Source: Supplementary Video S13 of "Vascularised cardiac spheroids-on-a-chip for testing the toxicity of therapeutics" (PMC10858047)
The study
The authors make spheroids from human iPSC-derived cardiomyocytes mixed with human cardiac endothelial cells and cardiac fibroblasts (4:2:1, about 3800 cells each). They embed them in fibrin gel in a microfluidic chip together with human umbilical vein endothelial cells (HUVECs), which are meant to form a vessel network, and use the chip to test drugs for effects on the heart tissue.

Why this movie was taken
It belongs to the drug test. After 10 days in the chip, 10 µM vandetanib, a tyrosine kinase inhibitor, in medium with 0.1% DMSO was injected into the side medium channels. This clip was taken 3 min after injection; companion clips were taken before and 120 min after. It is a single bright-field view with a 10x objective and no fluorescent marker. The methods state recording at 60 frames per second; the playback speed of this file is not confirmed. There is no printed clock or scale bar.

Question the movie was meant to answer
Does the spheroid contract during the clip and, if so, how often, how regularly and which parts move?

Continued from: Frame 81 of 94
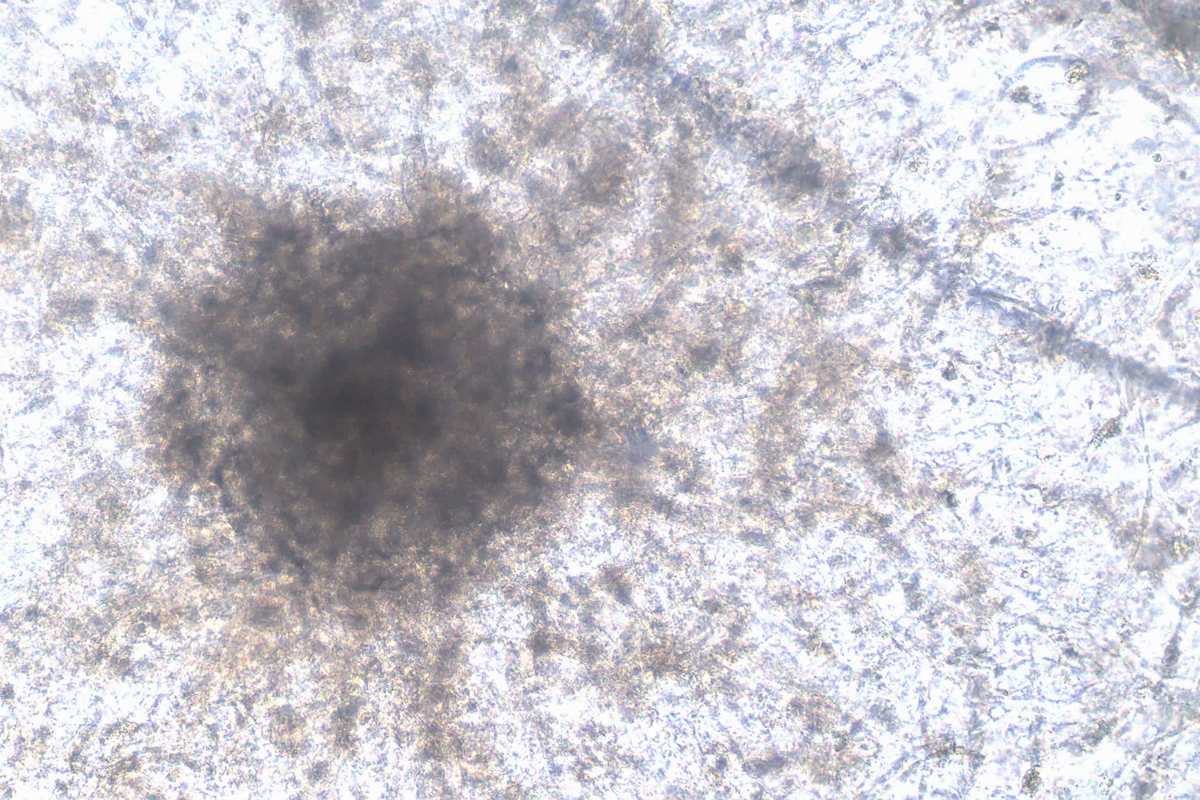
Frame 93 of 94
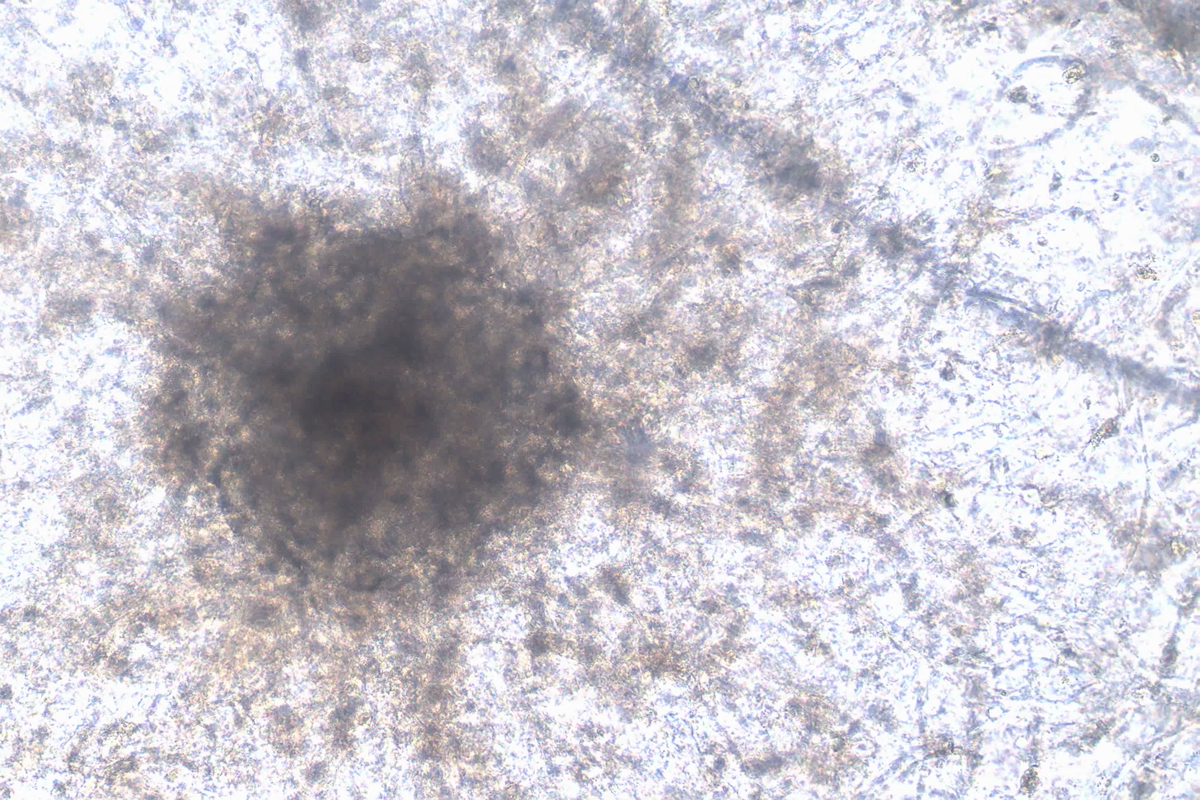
The spheroid gives its eighth beat and has relaxed again before the clip ends. The rim and gel pull inward from frame 87, peak at frame 88 with the same excursion as the first beat, fall to about half at frames 89-90 and are essentially recovered by frame 91. The cardiomyocytes are therefore still loading the surrounding matrix with undiminished force.

From frame 89 a second movement is added: the spheroid, the near gel and the distant cells all slide the same way by nearly the same amount and do not return. Tissue strain should converge on the spheroid and fade with distance, as it does during each beat, so this uniform shift is movement of the chip or the field and not contraction.

Across the whole clip the beats fall about 11.3 frames apart and differ by less than a frame, so this is a regular rhythm 3 min after vandetanib, without pauses or extra beats. In the pre-drug clip of the same spheroid, beats recur about every 6.7 frames. If both files have the same frame spacing, the rhythm is slower here; that would fit ion-channel block, but also cooling or disturbance from the injection.

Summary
The spheroid is engineered heart tissue in fibrin, and it is beating throughout this clip, 3 min after vandetanib. In each cycle the cardiomyocytes shorten together and draw the margin and surrounding gel inward from all sides, within about one to two frames; the tissue then recoils over about three frames and rests until the next beat. The pull is small, about 1% of the spheroid's radius on average around the rim, so it is easily missed by eye, but it converges on the spheroid, fades with distance and reverses fully each time. The core's texture changes coincide with these contractions.

This pattern fits spontaneous action potentials spreading through coupled cardiomyocytes, calcium-triggered shortening, and transmission of force to fibroblasts and matrix, although voltage and calcium are not reported. Peak strain does not decline from the first to the eighth beat and the outline stays intact. From frame 89 the whole field also slides uniformly, which is movement of the chip or field, not contraction.

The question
Yes, the spheroid contracts: eight beats, peaking near frames 9, 20, 32, 43, 54, 65, 77 and 88. They recur about every 11.3 frames, with intervals varying by less than one frame, so the rhythm is regular, with no skipped, paired or premature beat. The whole rim and the surrounding gel move. The flank facing the strand moves most, nearly 2% of the radius, the upper edge and central core less, and gel more than a radius away still moves.

The rate per minute stays open. At 60 frames per second it would be about 320 per minute, with a contraction and relaxation in under 0.1 s, too fast for human iPSC-cardiomyocytes; day-10 spheroids elsewhere beat near 2 per second (PMC7033479). The frames are probably spaced more widely than that.

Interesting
Beats recur about every 6.7 frames before the drug, 11.3 here and 7.8 at 120 min. If the three files share a frame spacing, beating slowed soon after injection and largely recovered. Vandetanib blocks hERG and, in iPSC-cardiomyocytes, sodium current at micromolar doses (PMC5891061), and a selective hERG blocker lowered beating frequency (PMC7582727). Cooling or the injection itself could do the same. My confidence in a drug effect is low; timestamps, the vehicle clips and voltage recording would test it.

The lower rim begins each contraction before the upper edge. This could be an excitation wave from a lower pacemaker site, or a camera reading rows in sequence. Confidence is low; rotating the camera or calcium imaging would decide.

The gel is pulled far beyond the margin, so the spheroid is mechanically integrated with its matrix. I am confident of the coupling, not of which cells provide it; troponin and vimentin staining with traction measurements would show this.

The long strand changes place relative to a curved tube between the pre-drug clip and this one, so it is probably outside the tissue and not a vessel. CD31 staining and dextran perfusion would test the tube.

